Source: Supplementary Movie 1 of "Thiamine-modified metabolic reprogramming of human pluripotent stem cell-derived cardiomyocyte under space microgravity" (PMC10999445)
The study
The authors sent cardiomyocytes derived from human pluripotent stem cells to the China Space Station, kept them in culture for 6 days (37 °C, 5% CO2) either in microgravity or in an on-board centrifuge simulating Earth gravity (1 g), and compared their contraction, calcium handling, structure and metabolism.

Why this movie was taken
It is the 1 g group, the reference for a companion movie of the microgravity group. The cells are cardiomyocytes differentiated from H9 human embryonic stem cells with the calcium sensor GCaMP6f knocked in (green, brighter when intracellular calcium rises). They were purified and plated on gelatin-coated culture chambers as a 2D culture. Single panel, green fluorescence; fluorescence recordings on the station were made with a microscope operated by astronauts. No clock or scale bar is visible in the frames supplied; the frame interval, magnification and day of recording are not stated. Many frames in the file are duplicates.

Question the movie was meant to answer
How do the calcium signal and any movement of the cells behave over time, and where in the field, in cardiomyocytes kept at 1 g?

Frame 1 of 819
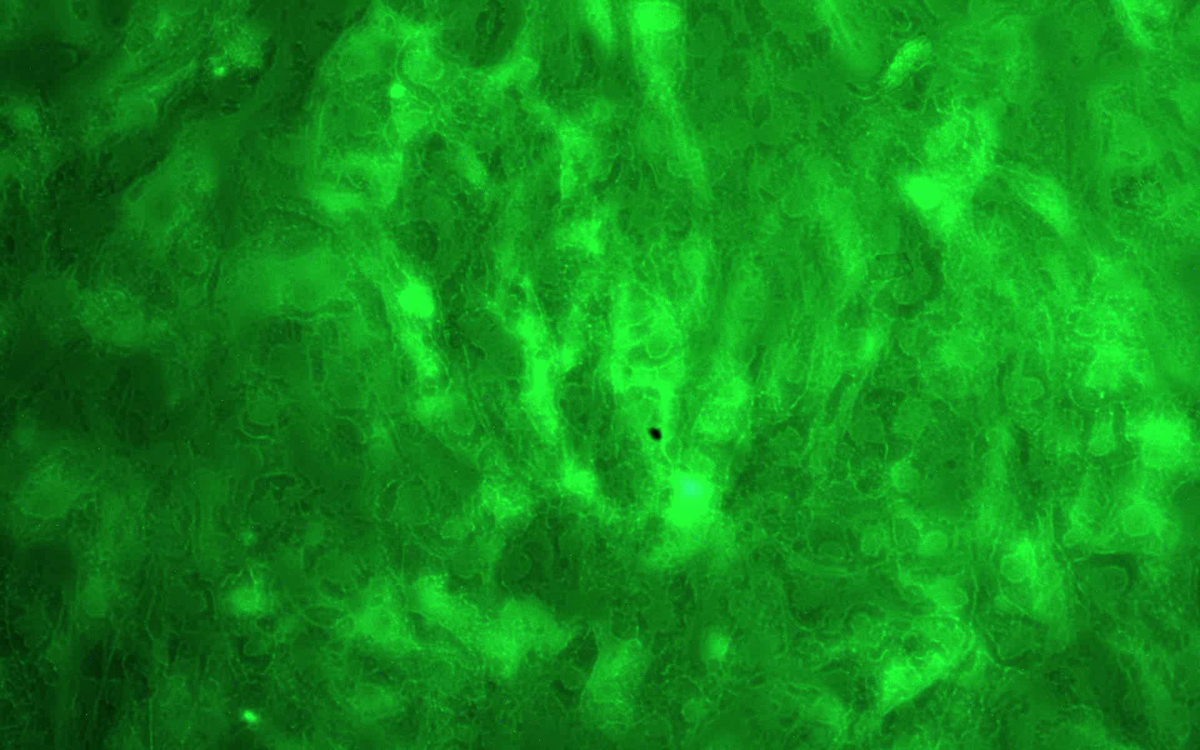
The system is a sheet of cardiomyocytes made from human embryonic stem cells, each carrying the calcium sensor GCaMP6f. Such cells are known to be immature and to beat without a nerve or pacing electrode. A spontaneous action potential opens L-type calcium channels, the entering calcium triggers further release from the sarcoplasmic reticulum through ryanodine receptors, and calcium binding to troponin lets the sarcomeres shorten. SERCA and the sodium-calcium exchanger then clear the calcium and the cell relaxes. Gap junctions pass the impulse between neighbours, so a well-coupled sheet should flash and tug nearly together. This 1 g culture sets the reference rhythm, transient shape and coordination against which microgravity is judged.

Here the cells form a crowded, nearly continuous layer. Elongated cells run roughly parallel through the middle, while broader cells elsewhere show rounded outlines, probably nuclei, and fine threadlike texture that may be cell edges or fibrils. GCaMP6f signal differs greatly between neighbours, with a few very bright cells among dim ones. That could reflect calcium, but equally sensor expression, cell thickness or out-of-focus light in a widefield image. One frame cannot tell whether the sheet is resting or mid-transient; only a change in the same cells will.

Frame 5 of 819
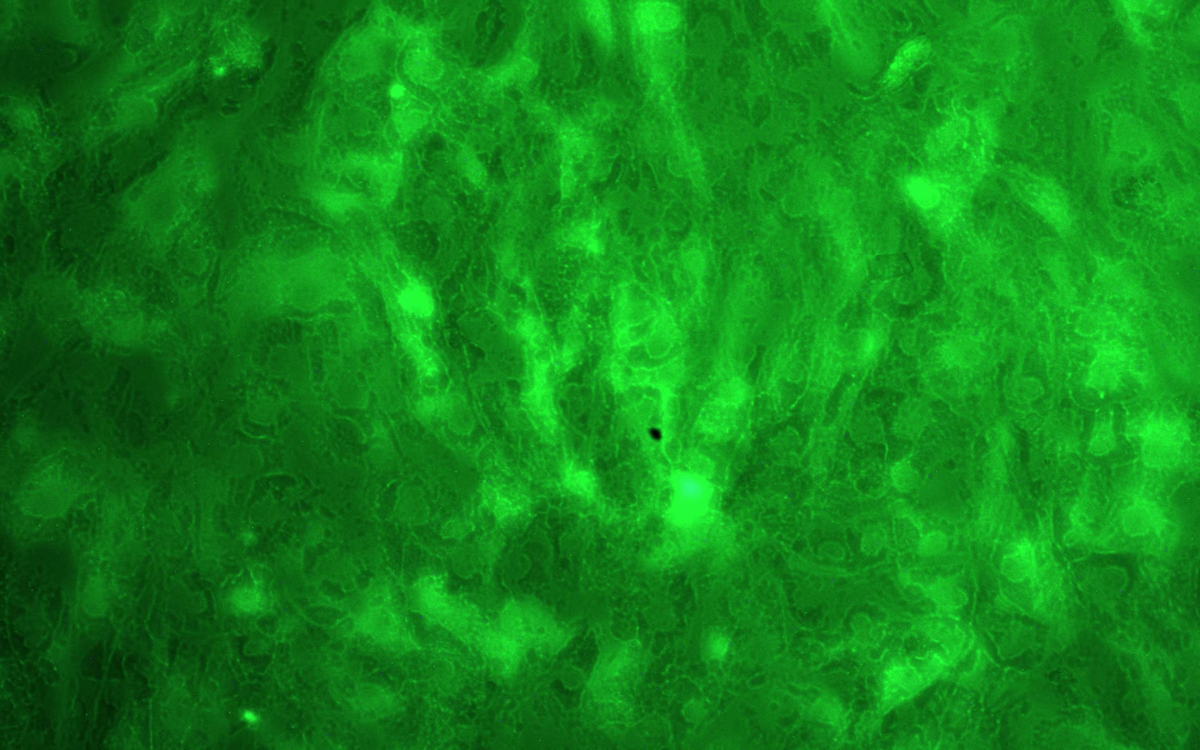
The cardiomyocytes are probably clearing calcium partway down a transient. The GCaMP6f signal falls across most of the sheet at once: most steeply in the elongated central strands and in a cell at the margin of the brighter side, about half as far in the cluster below the strands, and least in the dimmest cells and one dark patch. Dimmer lamp light or bleaching should lower every cell by a similar proportion, so the unevenness favours real calcium decline, though a slight focus change could contribute. SERCA pumping calcium back into the sarcoplasmic reticulum, helped by the sodium-calcium exchanger, would produce this fall.

The first frame therefore probably caught the sheet with calcium still well raised. The brightest cells remain bright, so much of the cell-to-cell contrast is likely sensor expression or thickness. Cells on the dimmer side ease apart by a minute amount, far less than a cell's width, so mechanical relaxation may be under way. Without a rise or a frame interval, neither decay time nor beat rate can be read yet.

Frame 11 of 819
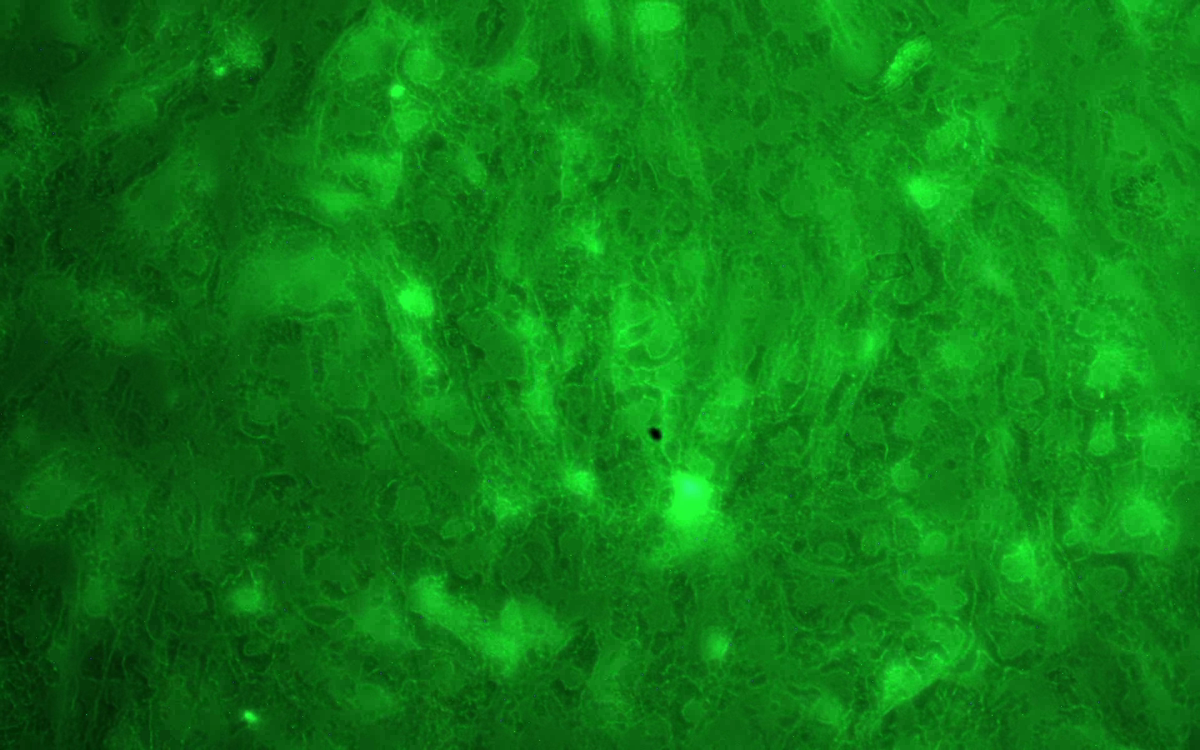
The cardiomyocytes keep clearing calcium, and the decline continues across much of the sheet. GCaMP6f signal falls steadily in the elongated strands, in cells toward the upper edge and along one side, and in a cell beside the lower cluster. Several rounded cells and small bright spots hardly change, which again argues against simple lamp dimming or bleaching. So many cells were probably sharing the tail of one transient, as expected if gap junctions couple them, although a shared decay does not show that they fired together.

The strands dim more in the first part of the interval than toward its end, as expected when SERCA and the sodium-calcium exchanger slow as free calcium nears its resting level. GCaMP6f's own calcium release also shapes this tail. The brightest cell looks close to saturated, so its steadiness says little about its calcium. Cells on the dimmer side spread apart by a tiny fraction of a cell's width, so relaxation is probably still finishing as calcium falls.

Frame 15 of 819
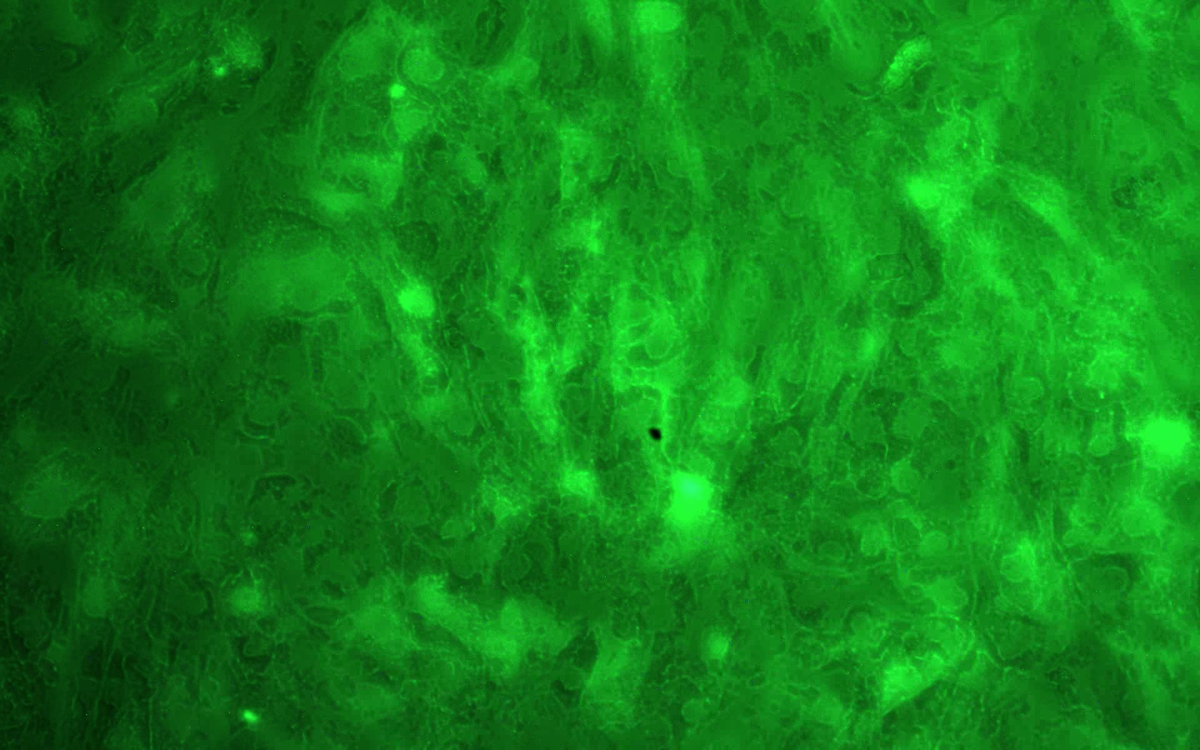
The cardiomyocytes have started a new calcium transient. GCaMP6f signal keeps falling at the start of the interval and then rises within at most three frames, whereas the preceding decline lasted about ten. A fast rise and slow fall fit a spontaneous action potential opening L-type channels and triggering ryanodine-receptor release, with slower clearance by SERCA and the exchanger. This supports reading the earlier dimming as calcium decay.

The rise is graded across the sheet. A cell at the brighter side's margin jumps to near saturation, and a dimmer, unsaturated patch of cells further down the same margin has already made most of its rise. The central strands are only about a third of the way up, one cell below them brightens, and cells on the opposite side have not begun. Excitation therefore seems to reach that margin first and the opposite side last, probably through gap junctions, although slower calcium release in the later cells could add to the delay. Whether it starts there or enters from beyond the field is unknown.

Cell outlines hardly move yet, as expected if force lags calcium.

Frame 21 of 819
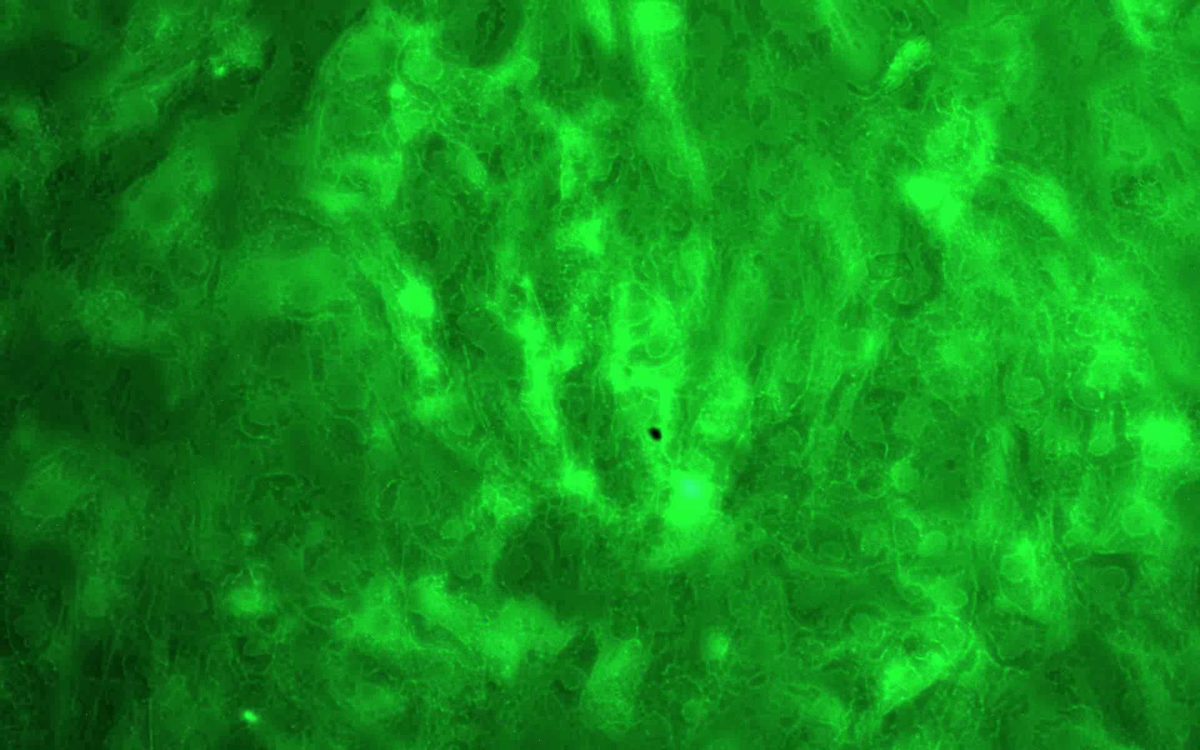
The cardiomyocytes take the new transient through its peak and begin clearing calcium. GCaMP6f signal in the central strands and the brighter-side cells climbs further at once and stays high for about three frames. It then falls, with strand detail reappearing inside cells that had looked saturated, but remains above its level at the start of the interval. SERCA and the exchanger are now probably outpacing release; clipped signal hides the true peak height.

Cells on the dimmer side, which hardly responded before, brighten later, when margin cells on the brighter side are already past their maximum. They therefore do join the beat, so absent coupling or undetectable sensor no longer explains their earlier silence. Delayed conduction through gap junctions fits best, with slower calcium release possible. A dim patch below the strands stays low beside responding neighbours, perhaps poorly expressing or non-myocyte cells.

The sheet also contracts, slightly. Cells on the dimmer side draw in toward a common point and the strands shift along their length, by a few hundredths of a cell's width at most. Contraction is therefore probably largely isometric within the attached sheet, or partly out of plane.

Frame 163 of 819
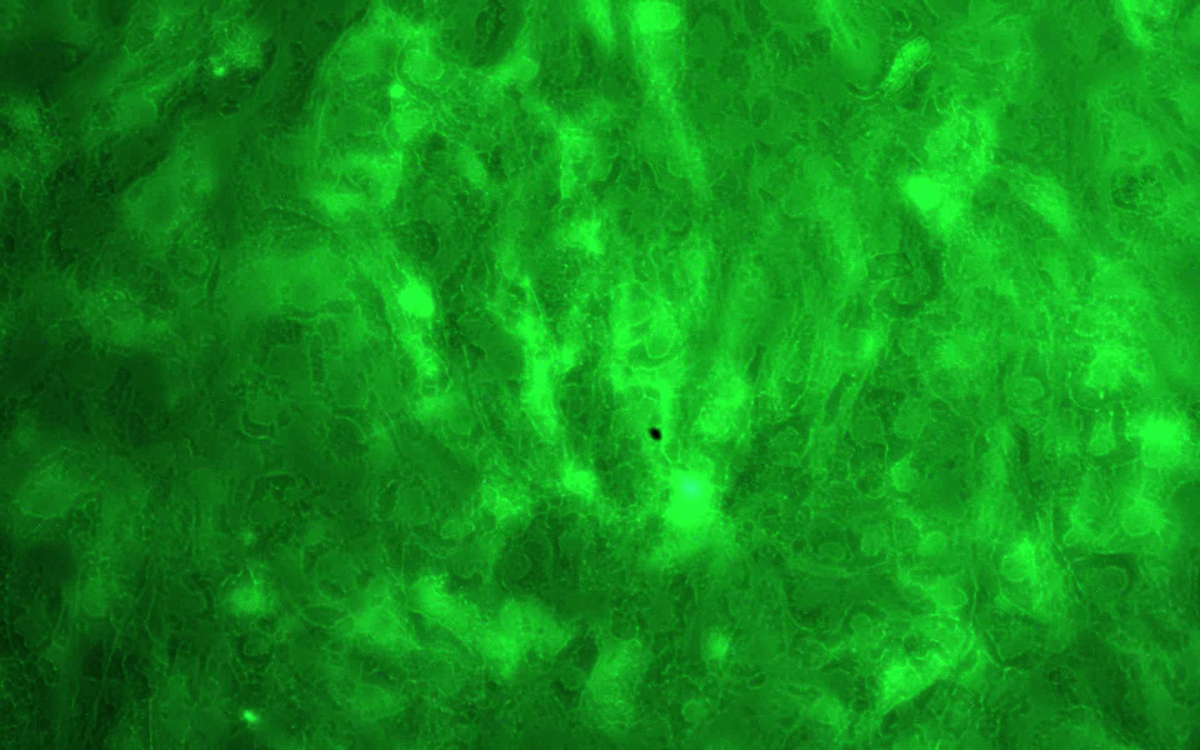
The cardiomyocytes are still beating in much the same way after many cycles. The sheet is again in early calcium clearance, and GCaMP6f signal in the strands, the brighter-side cells and the lower cluster closely matches the earlier beat, so there is no obvious bleaching, calcium build-up or fading response. One cycle takes about 20 frames, with a fast rise and a slower fall that is still creeping down when the next rise begins, so there is no long rest at baseline. The sheet has fired seven evenly spaced beats since the last note, but without a frame interval this gives no rate.

The order of activation also repeats. The cell at the brighter side's margin and the patch below it begin rising while their neighbours are still near rest, that side then flares, and the central strands stay high as it starts to fall. The impulse therefore probably enters from or near that side and spreads through gap junctions. Strong sensor expression could make the bright margin cell's rise detectable earlier, but the patch below it is dim and leads too. With each beat the dimmer-side cells gather toward the same point and return, a contraction too small to notice by eye.

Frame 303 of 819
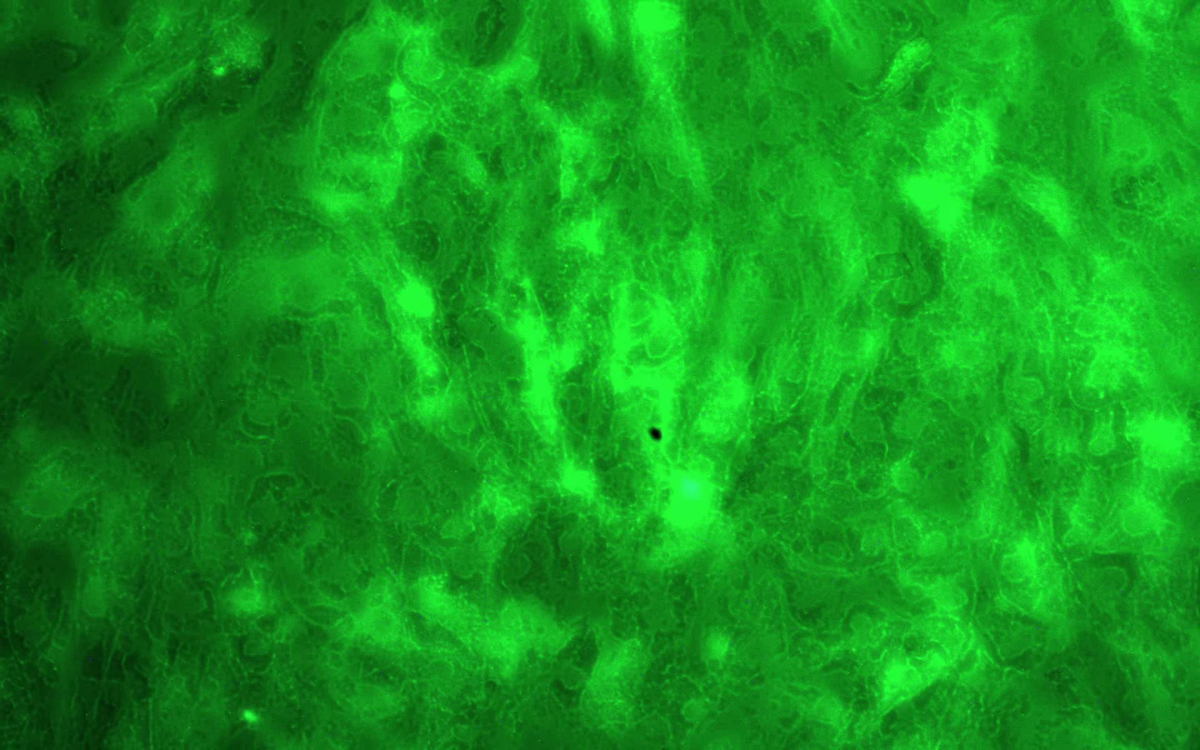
The cardiomyocytes keep a stable spontaneous rhythm, and the sheet is again just past a calcium peak. GCaMP6f signal is somewhat higher than at the last note, most simply because this frame falls slightly earlier in clearance. One cycle still takes about 20 frames, and seven more beats have passed. Signal still drops to a clear low between beats, so SERCA and the sodium-calcium exchanger probably restore resting calcium each time, with no obvious build-up or bleaching.

The brighter-side margin cell again flares first, while the central strands are only starting to rise, and cells on the opposite side are still brightening as the strands fade. Between beats this cell is no brighter than some neighbours, so strong sensor expression explains its lead less well. Early activation, from a pacemaker in or beyond this margin, is more likely, although a faster local calcium release remains possible. Cells on the dimmer side are still drawn together as calcium starts to fall, so the contraction outlasts the calcium peak, though it remains very small.

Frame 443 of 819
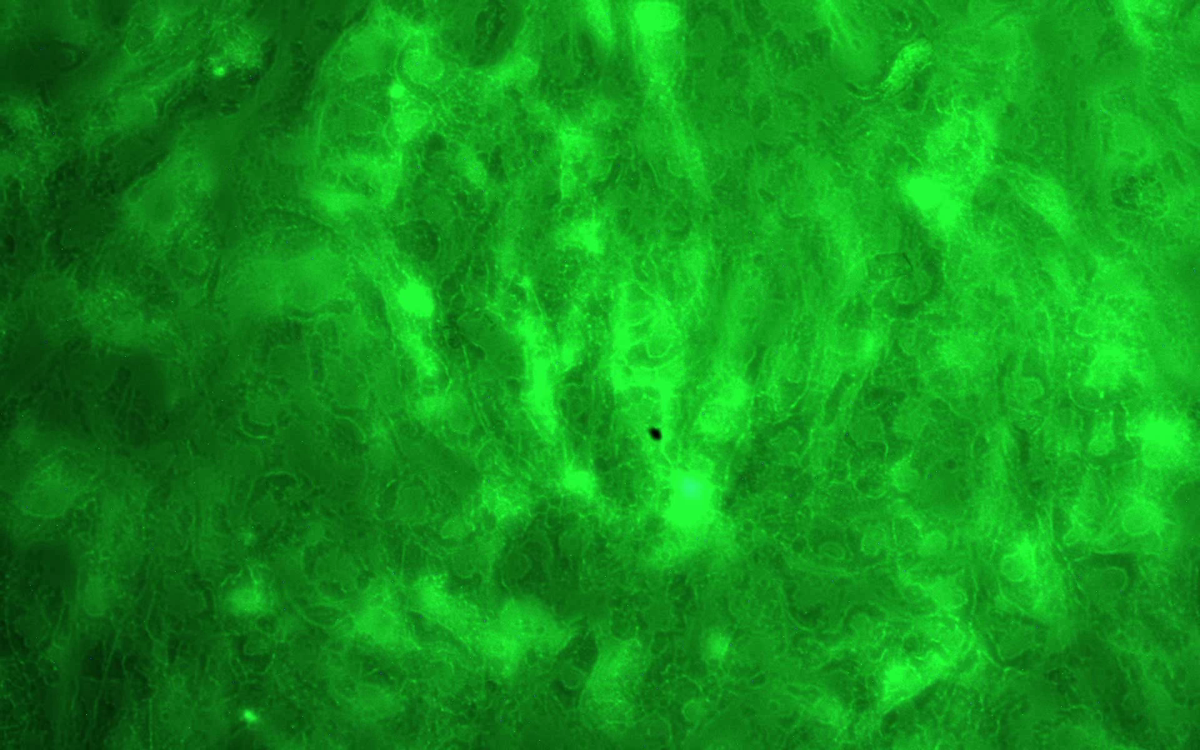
The cardiomyocytes hold the same spontaneous rhythm, and this beat is again just past its peak. In the full cycle leading here, GCaMP6f signal loses half its height in about five frames, keeps declining ever more slowly, and is still edging down when it climbs steeply within about three. Calcium clearance therefore fills nearly the whole interval between beats. The cycle again takes about 20 frames, every beat since the last note arrives on time, and no transient has a double peak or a failed rise. Its peak and low both sit a few per cent above the first beats, while the swing between them is unchanged. Release and reuptake therefore still look balanced, and bleaching is not evident.

The brighter-side margin cell again starts rising while the strands are still low, and is fading when they peak. This repeated order favours one stable leading site near that margin. In other stem-cell-derived cardiomyocytes, funny current and spontaneous calcium release driving sodium-calcium exchange can set such automaticity; neither is measured here. The same small inward pull of the dimmer-side cells accompanies the beat.

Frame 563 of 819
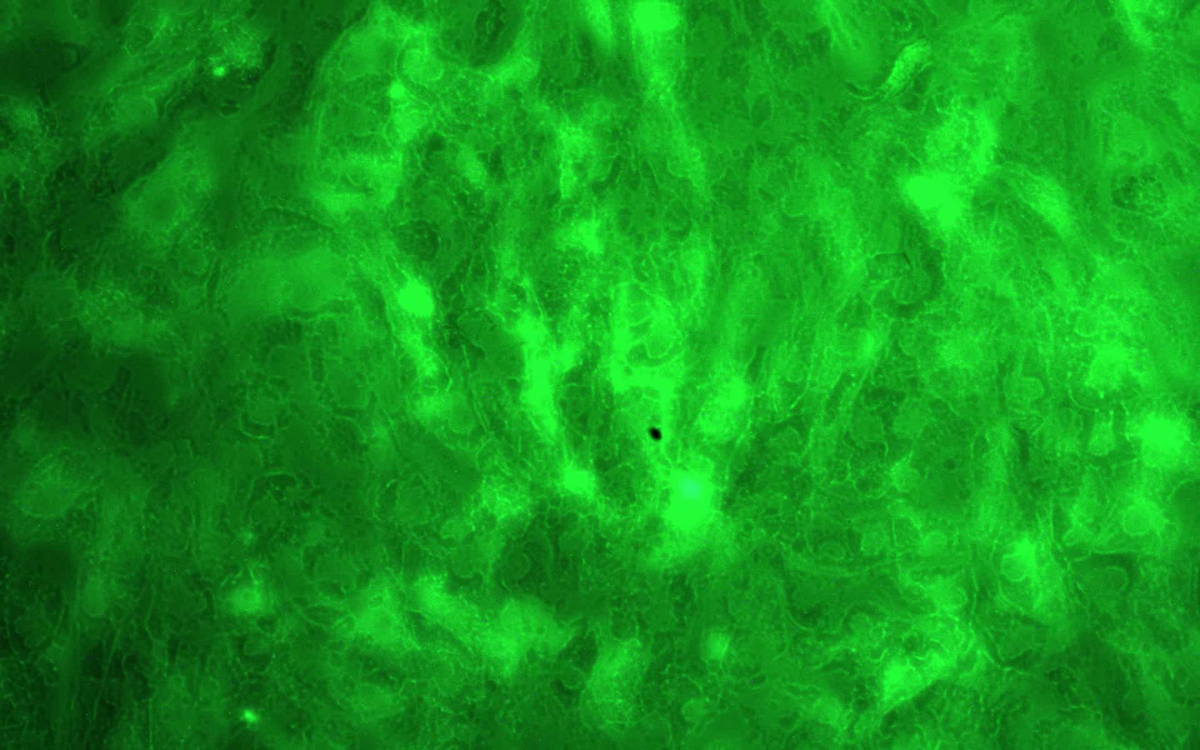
The cardiomyocytes keep their spontaneous beat at the same pace, and the sheet is again just past a calcium peak. A cycle still takes about 20 frames, so six beats have passed since the last note. GCaMP6f signal climbs from its low to a near-saturated peak within about six frames and is already declining two frames later. The low differs little from the last note but lies several per cent above the first beats. Silent and responsive cells share that rise and the swing has not changed, so a shared background or illumination change explains it better than resting calcium build-up. SERCA and the sodium-calcium exchanger therefore still appear to balance release.

The transient's size remains uneven between cells. The central strands gain roughly a third over their resting signal, whereas a broad, hazy cell beside them gains only about half as much, and later. It may release less calcium or be diluted by out-of-focus light, but it does join the beat. The dim patch below the strands gains only about a twentieth as its neighbours flare, so it is the clearest non-responder. Cells on the dimmer side again pull inward by a few hundredths of a cell's width.

